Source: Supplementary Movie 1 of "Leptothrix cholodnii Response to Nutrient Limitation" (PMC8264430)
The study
The authors culture the sheath-forming filamentous bacterium Leptothrix cholodnii SP-6 in microfluidic chambers, abruptly withhold single nutrients (or carbon and calcium together) from the medium, and film what this does to growth, cell chains and the sheath.

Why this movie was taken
It is the baseline, SP-6 in full-strength MSVP, a synthetic complete medium containing mineral salts, vitamins and pyruvate, for comparison with the depleted media. Cells from a 2-day liquid culture were seeded at roughly 1-10 per chamber, at 25°C. The large square is probably one "2D chamber", 100 µm x 100 µm and about 1.3 µm high; the low ceiling keeps cells in one plane. The frames are single-panel greyscale and no fluorescent label is mentioned for this movie; the exact optical mode is not stated. The printed clock runs from 00:00 to 10:30, read as hours:minutes, about 5 min per frame over 127 frames. The scale bar has no printed length.

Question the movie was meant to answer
How do SP-6 cells grow, divide and arrange themselves over time in the chamber when no nutrient is withheld?

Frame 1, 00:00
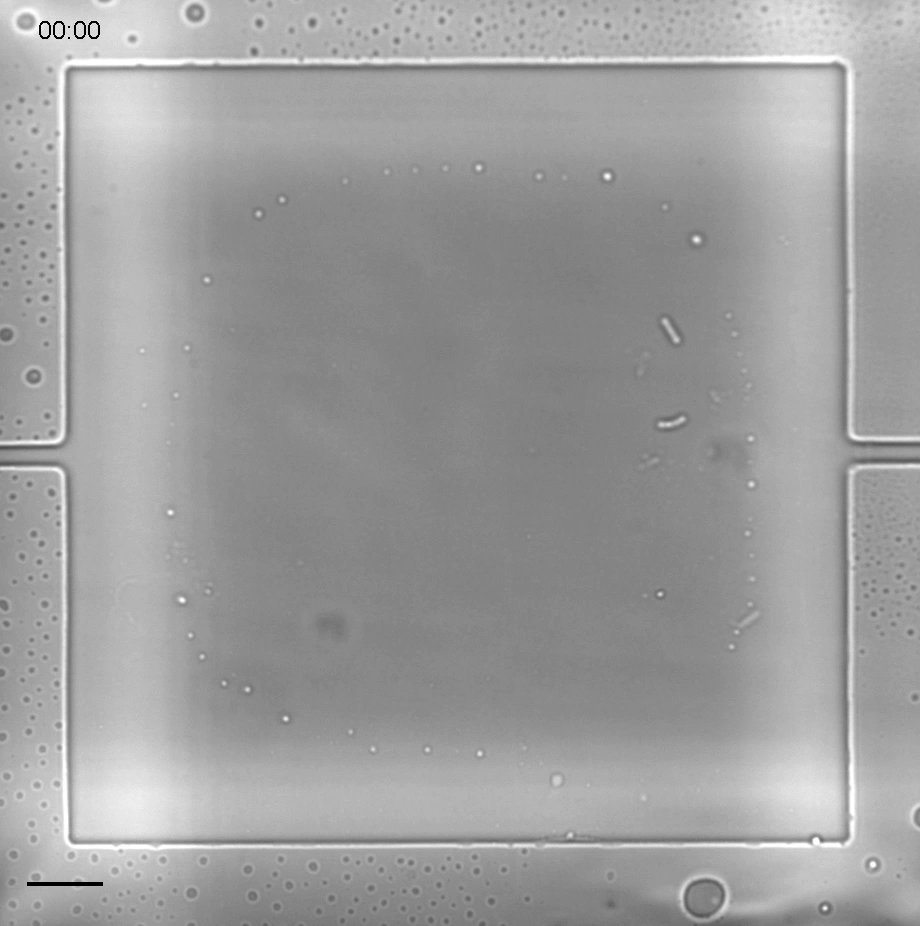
Leptothrix cholodnii is a rod-shaped aerobic bacterium that normally lives as a filament. Each rod elongates and divides across its long axis, and the daughters stay end to end because they secrete fine fibrils that stick to surfaces and to one another and mature into a shared tubular sheath; in this strain the sheath is an assembly of nanoscale fibrils (PMC4929540). Single cells can also found filaments elsewhere: a related Leptothrix strain is reported to carry one polar flagellum, and its short ensheathed fragments move rapidly with brief pauses (PMC5037351). Here pyruvate supplies carbon and energy, and minerals and vitamins, including the calcium whose removal this study tests, are all present. The movie therefore asks how growth, division and chain-keeping proceed unrestricted, with the low ceiling forcing any filament to spread in one plane.

The population is at its founding stage: three separate short rods lie in the half of the chamber nearer one side channel, and no long chain is present. If the chamber is 100 µm wide, each rod is roughly 3–4 µm long. The middle rod bends near its midpoint, so it may be a dividing cell or two joined daughters, though a still image cannot settle this. No sheath is resolved, which does not exclude thin fibrils. The rounded specks ringing the chamber are probably droplets or particles, not cells. Growth and motility cannot yet be judged.

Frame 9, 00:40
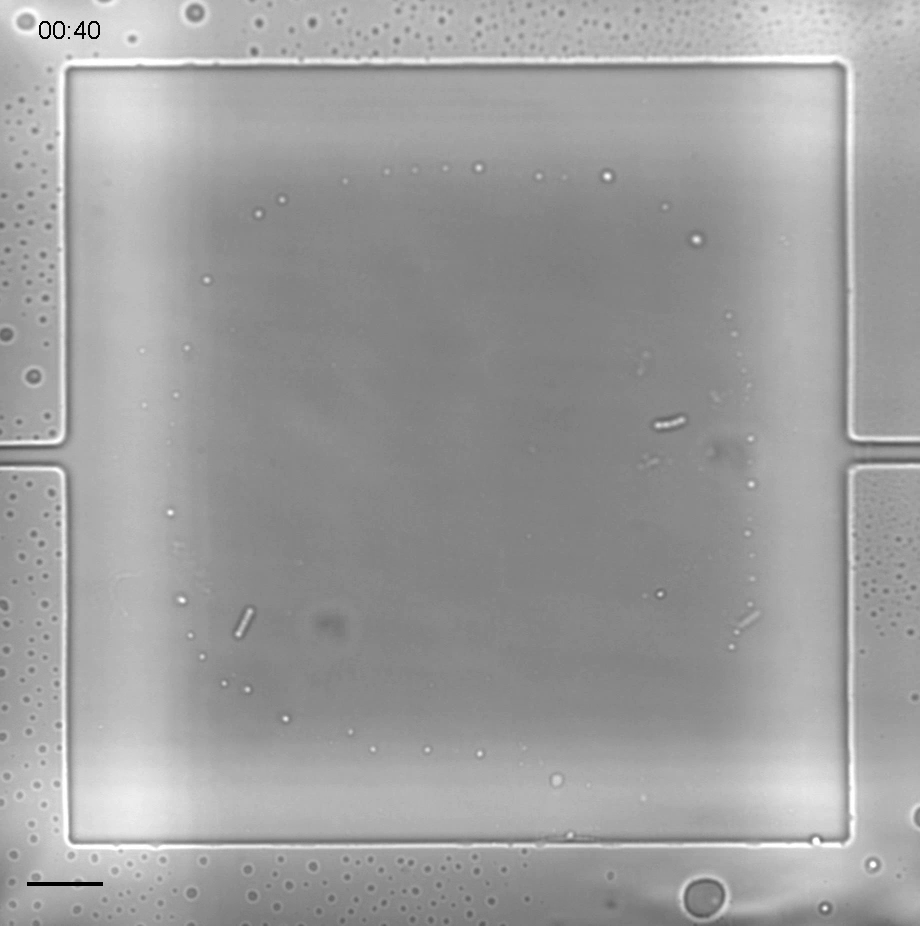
The founders behave in two ways: two rods stay attached while a third remains free. The free rod, which began farthest from the faint one, turns and shifts by only 1–5 µm per frame over the first 15 min, passes close to the middle rod at 00:20 without joining it, and moves about 19 µm by 00:25. It then barely changes place until 00:30, crosses about 63 µm to the opposite corner by 00:35, and comes partway back by 00:40. Only one free rod appears each time, so this is very likely one cell. A 63 µm step in a single 5-min interval is several times what Brownian drift should give a rod this long. Flagellar swimming in bouts is plausible, and a related Leptothrix moves rapidly with intermittent short breaks (PMC5037351), although a brief flow could contribute; with 5-min sampling, the true path and speed are unknown.

The two stationary rods are probably held by surface adhesion, perhaps through secreted fibrils too thin to resolve here. The middle rod has straightened, and it and the free rod are each about 0.2–0.3 µm longer than at the start, consistent with slow early growth but near the measurement limit. No separation or new chain is visible, so the population still numbers three. The ring of specks stays fixed, supporting its non-cellular reading.

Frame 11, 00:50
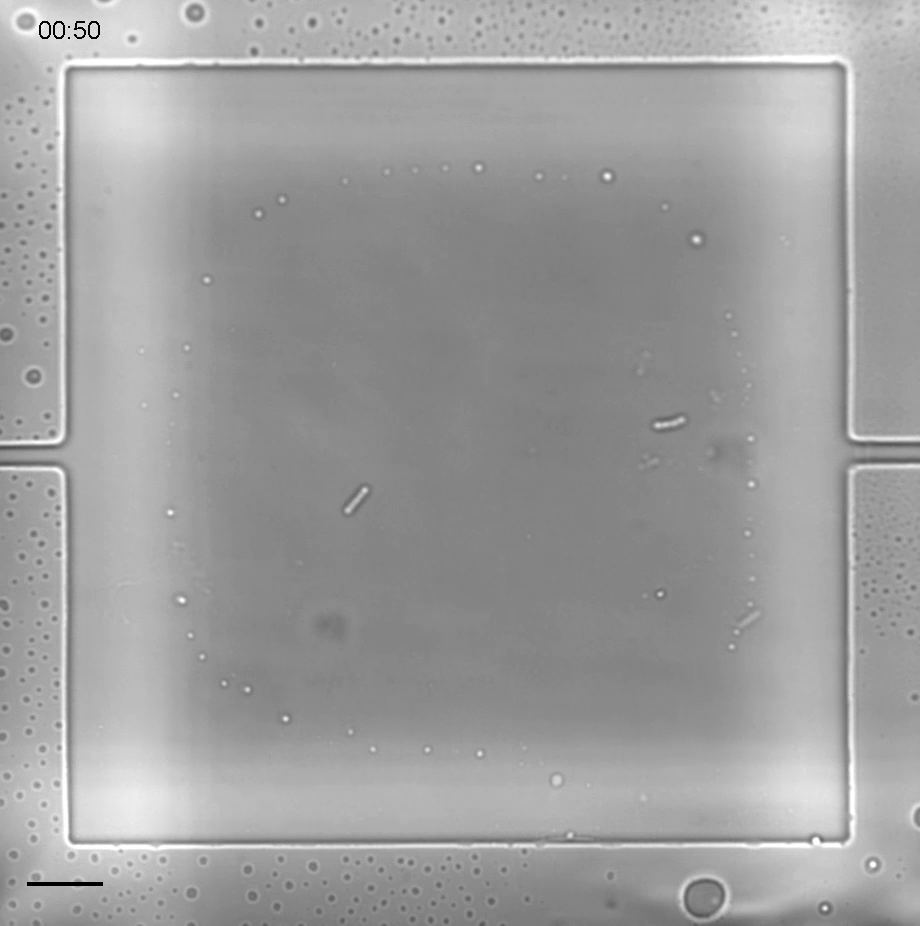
The free founder is still unattached, while its two companions stay anchored. Over these 10 min the loose rod moves about 20 µm toward the chamber centre by 00:45, then about 9 µm more by 00:50, changing direction and turning its long axis each time. The change of direction argues against steady flow carrying it. Steps this size fall within what thermal diffusion could give a 4 µm rod over 5 min, so unlike the earlier long crossing, they do not by themselves indicate flagellar swimming. Either way, this cell has not made a lasting hold on the surface.

The attached rods keep position and orientation, consistent with adhesion. The one beside the ring of specks is much fainter than the others, so it may lie slightly out of focus or may be a less dense, possibly non-viable cell; later growth would tell. None of the three lengthens measurably or divides, which is unsurprising over so short an interval.

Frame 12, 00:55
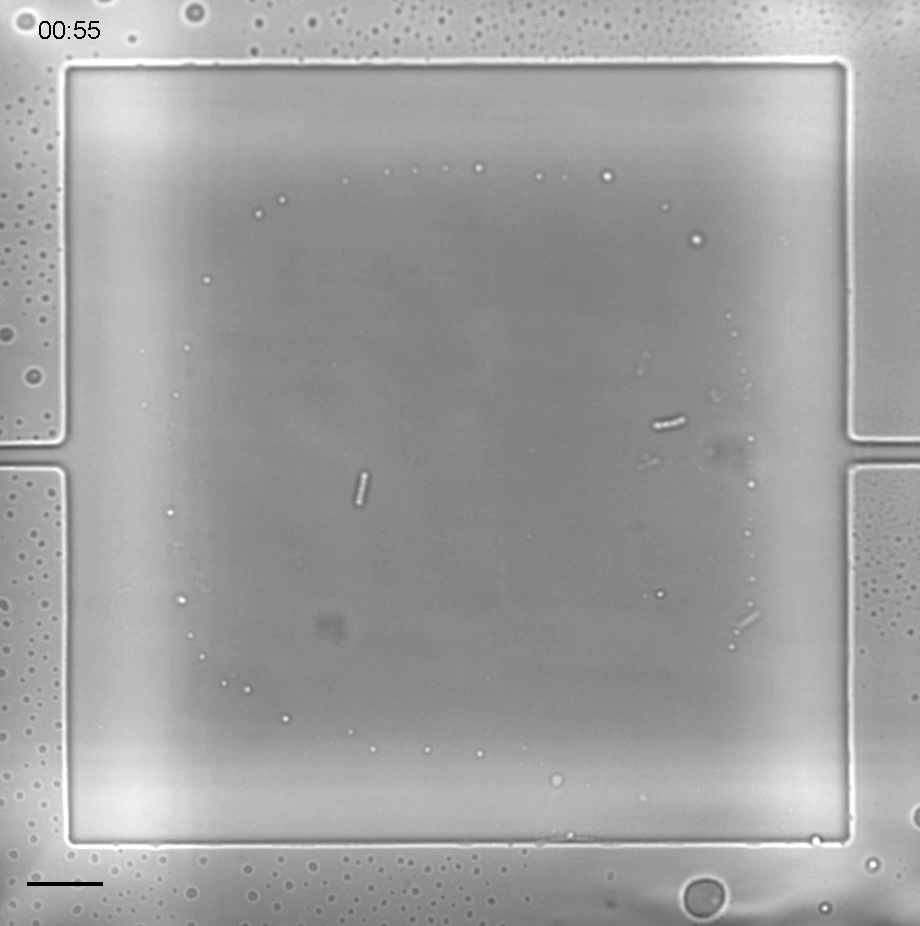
The free founder pauses but has not clearly attached. Its centre shifts only about 1.5 µm in 5 min, after steps of roughly 20 and 9 µm, while its long axis turns by about 25–30°. A few secreted fibrils, or drag against the close floor and ceiling, could restrain it. However, the same rod made equally short steps at 00:05, 00:10 and 00:30 and then moved on, so a single short step is part of its stop-and-go behaviour rather than good evidence of a new hold. Both poles move by a similar amount, so the rod is not simply pivoting about one firmly glued end. A stable position over several frames would be the better test of attachment.

The rod is about 4.3 µm long, with no division and no measurable change over these 5 min. The two anchored companions hold position and orientation, and the population remains three.

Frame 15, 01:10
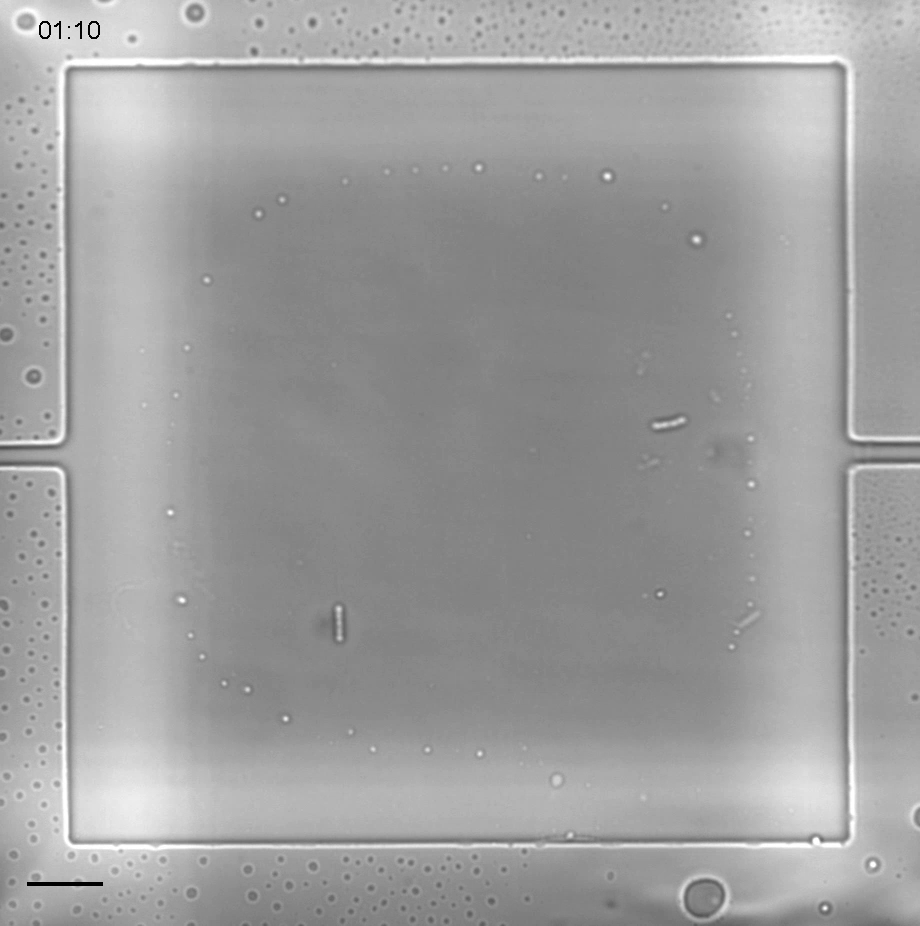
The free founder has probably now attached. It first travels about 17 µm toward the chamber's lower wall by 01:00, a step within what diffusion could give, so swimming is not required to explain it.

From 01:00 to 01:10 the rod's centre moves only about half a micrometre, while its long axis turns roughly 15° in smaller and smaller steps. Two still intervals in a row, with the turning also dying away, are new for this cell. The upper pole stays nearly fixed and the lower pole does most of the swinging, as expected of a rod tethered near one pole and then held along more of its length. Secreted sticky fibrils, known to promote surface attachment in sheathed bacteria, could do this, although pinning between the close floor and ceiling is also possible.

Both this rod and the nearer anchored rod have been growing from the start: each has lengthened from about 3.7 to 4.4 µm since 00:00. That is slow, a doubling in very roughly 4–5 h, as expected of cells adjusting after transfer from an older culture. No division is visible, and the faint rod is unchanged.

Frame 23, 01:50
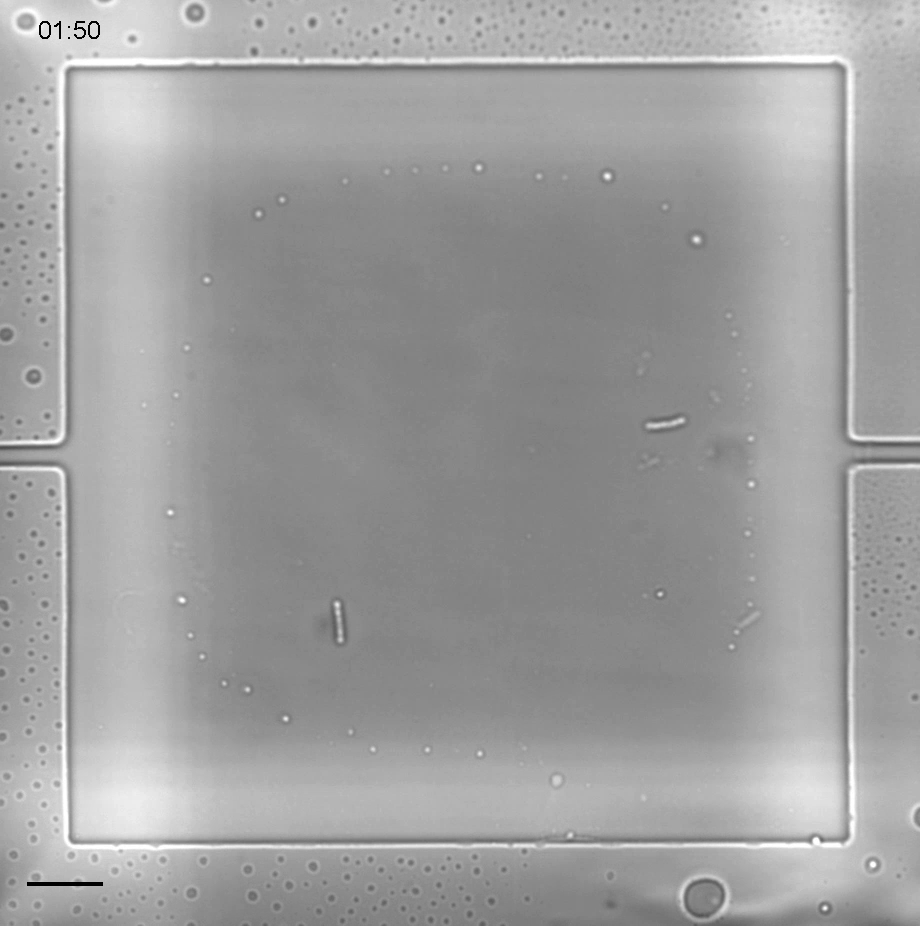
Two founders are growing faster than in their first hour, so they are probably leaving a lag. Over 40 min the rod nearer the side channel lengthens from about 4.4 to 5.1 µm, and the formerly free rod from about 4.5 to 5.4 µm. If growth is exponential, this implies a length doubling in very roughly 2.5–3 h, presumably as pyruvate-fuelled synthesis adds wall and cytoplasm.

The rod near the channel keeps its outer pole in place while its inner pole advances, so it is probably held near the outer end; this need not mean that only one pole grows. The other rod extends both ways about a steady centre and tilts only a few degrees, which supports attachment since 01:00.

The faint rod neither moves nor measurably lengthens, making dormancy or death more likely than defocus alone. No division is resolved, though an early septum could be hidden.

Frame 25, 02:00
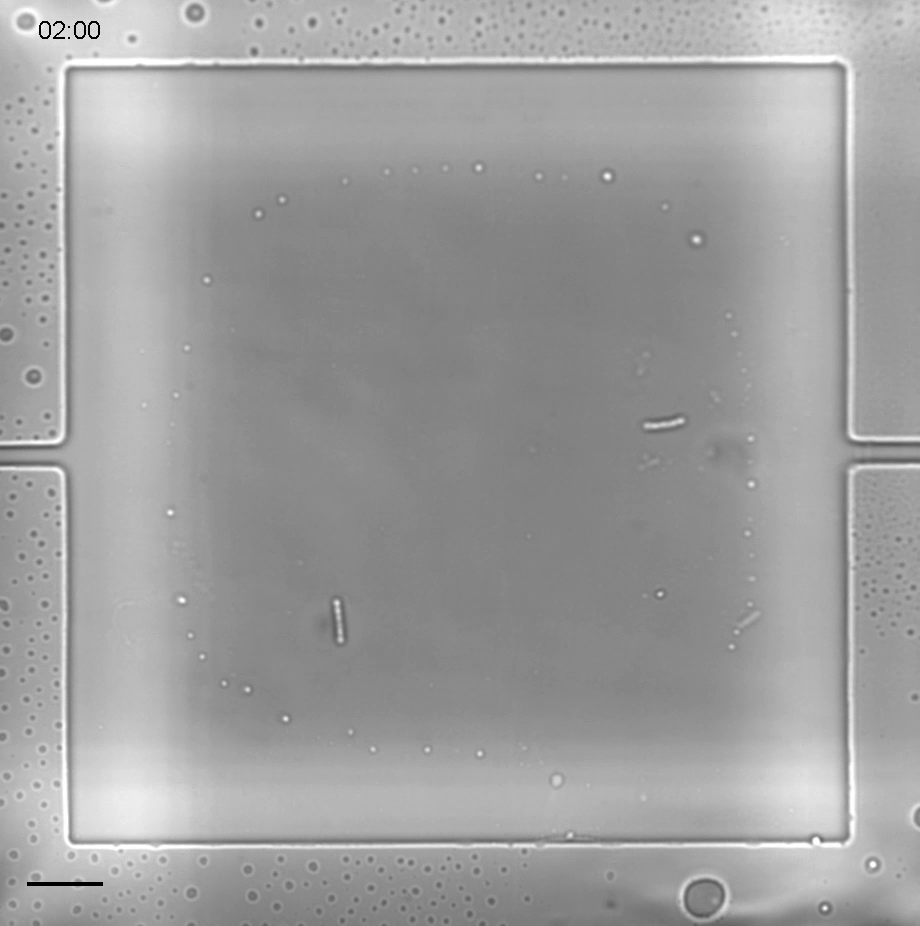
The two attached founders probably continue their slow elongation without dividing. Over 10 min, the rod near the side channel gains roughly 0.2–0.3 µm, mostly at its inner pole, and the formerly free rod gains about 0.2 µm. A length doubling in 2.5–3 h predicts about this much, but each gain is only a pixel or two, so it supports the earlier trend rather than refining the rate. Both cells hold position and orientation, so attachment persists as they grow.

Bright, bead-like spots line the interior of both rods. They could be storage granules, since Leptothrix is known to accumulate polyhydroxybutyrate, although unlabelled contrast cannot identify them and edge optics may contribute. Gaps between the spots should not be read as septa: neither rod shows a clear constriction. The faint rod remains unchanged, so only two of the three founders are visibly contributing growth.

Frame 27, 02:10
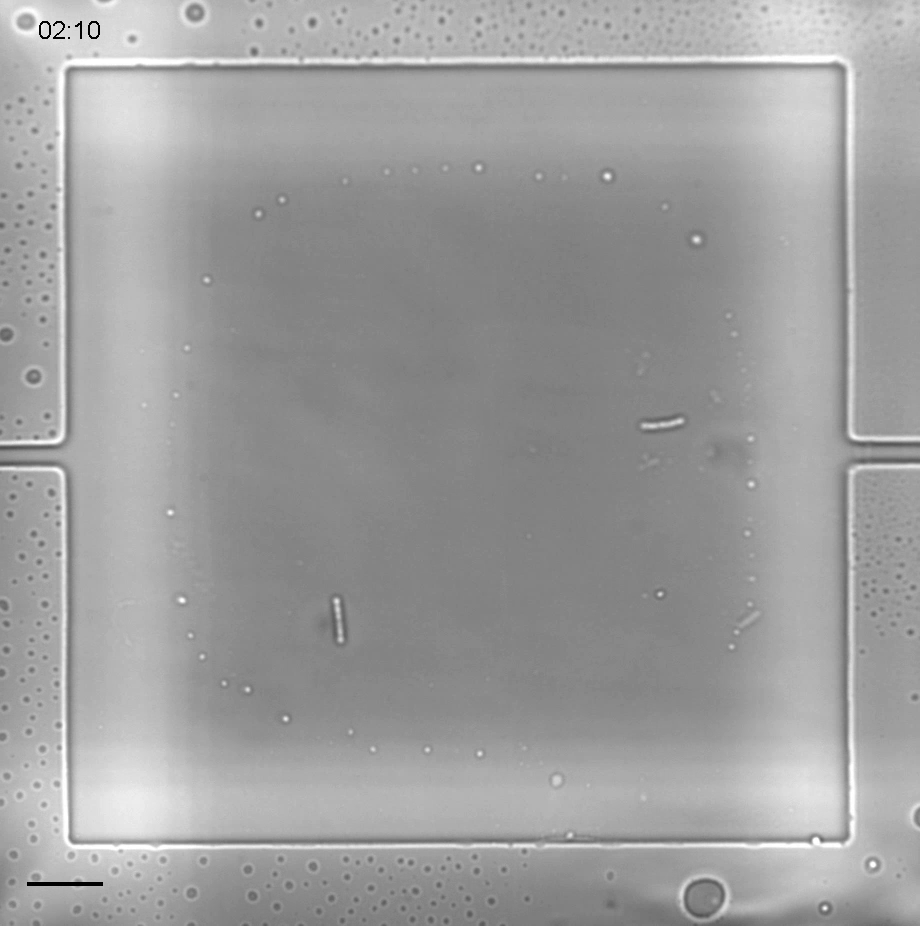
The two active founders are still in the elongation phase of their first cell cycle here, adding length without a visible division. Each gains about 0.2 µm in these 10 min, close to what a doubling time near 2.5–3 h predicts, so they appear to grow alike. The rod near the side channel advances its inner pole toward the chamber centre while its outer pole stays in place, so the hold near that outer end has now persisted through repeated growth steps. The rod that was once free now extends mainly at its upper pole.

Both rods keep their orientation, with the channel-side rod still gently curved. Neither shows a clear midcell constriction, although septation could be under way below what this contrast resolves. The faint third rod remains unchanged, which adds a little weight to the view that it is dormant or dead.

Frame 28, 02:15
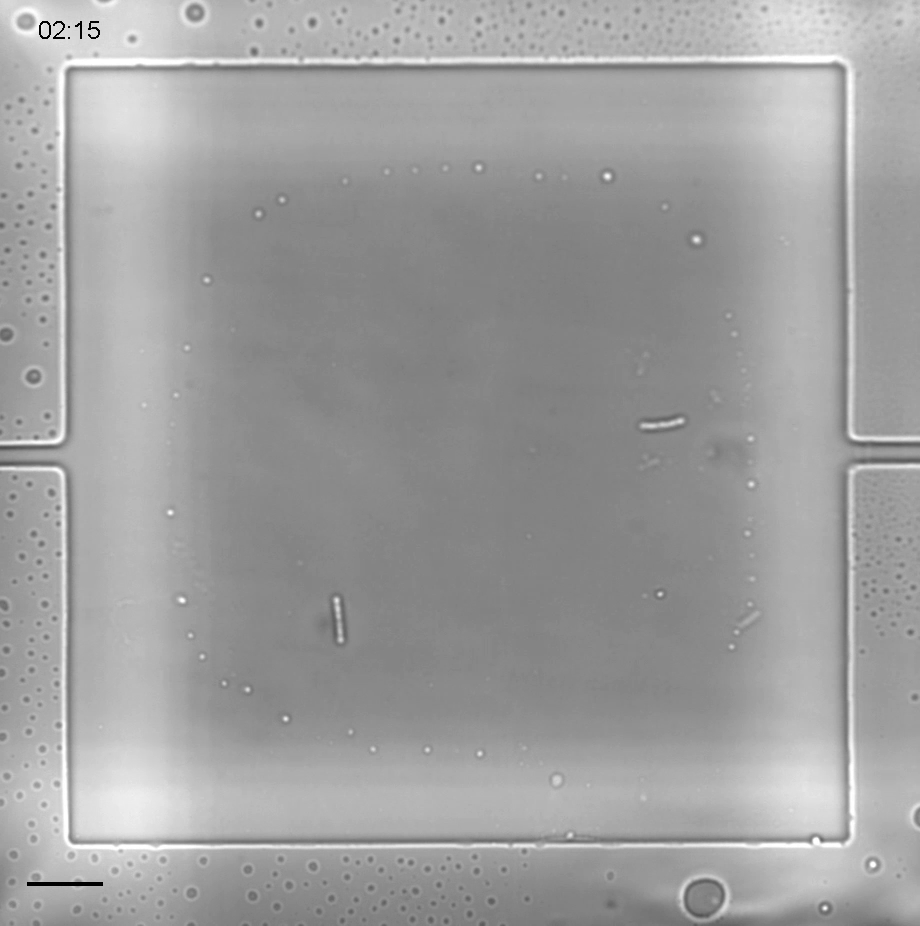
The two active founders continue their first visible growth cycle in the chamber without dividing. The rod near the side channel advances its inner pole by about 0.1–0.2 µm while its outer pole stays put. A length doubling of 2.5–3 h predicts just over 0.1 µm in 5 min, so this fits the trend but is too close to measurement error to count as evidence alone. The other attached rod shows no measurable gain, and the faint rod is unchanged.

Neither growing rod kinks, constricts or separates, so a completed division is not visible after more than two hours. That is compatible with the estimated growth rate, and perhaps also with a lag as cells from a 2-day culture, probably nutrient-depleted, rebuild ribosomes and enzymes in fresh medium. Because Leptothrix daughters can stay joined end to end, a finished septum might show only as a faint notch and could be missed here.

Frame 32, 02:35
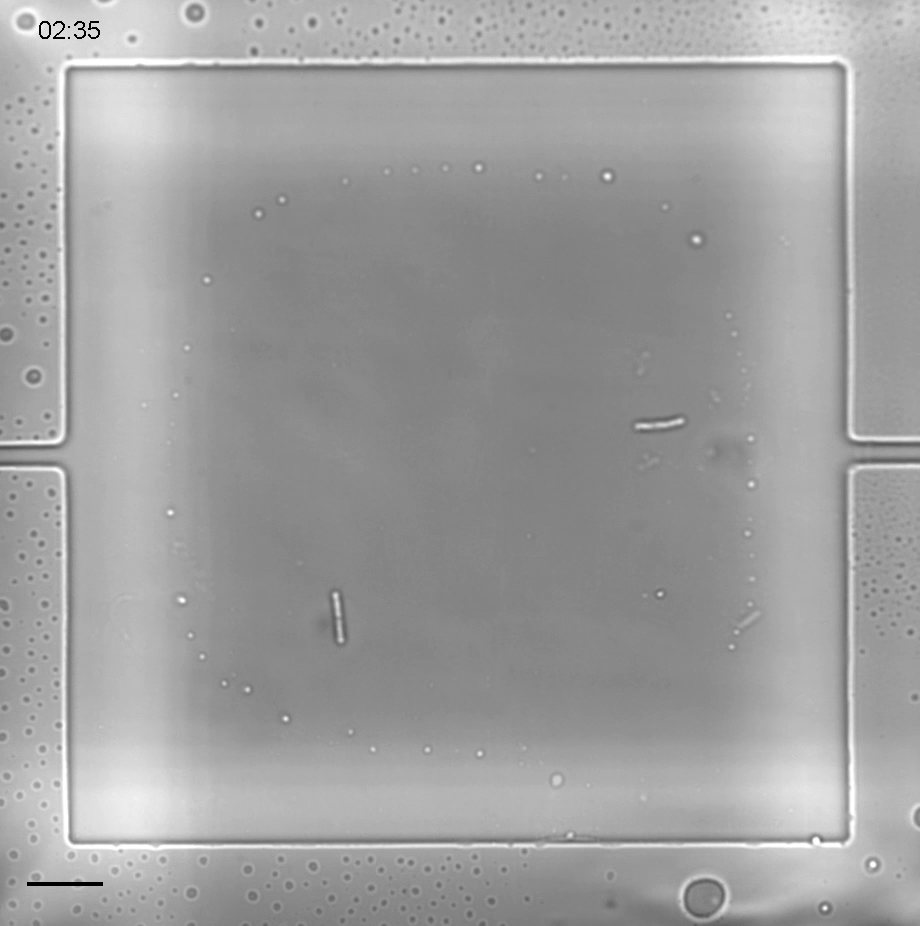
The formerly free founder is probably building a division septum. A narrow dark gap becomes clear by 02:30–02:35 at almost exactly the middle of the rod, where division machinery would be expected to split it into equal daughters. Unlike the shifting internal spots, the gap deepens while keeping its place halfway along the growing cell. The halves remain in line and touching, so separation has not occurred, and unlabelled contrast cannot show whether the septum is closed.

Both active founders lengthen by roughly 0.6 µm in 20 min, about 10%, in line with a doubling time near 2.3–2.5 h. The formerly free rod now advances mainly its upper pole while the lower one stays put, unlike its earlier two-way extension. Its hold has probably become stronger near the lower end, though wall synthesis need not be confined to the upper end. The channel-side rod still advances its inner pole. It too shows a fainter persistent notch, about two-fifths of the way from its inner pole, so it may be starting an off-centre division or be two unequal joined cells. The faint rod remains unchanged.

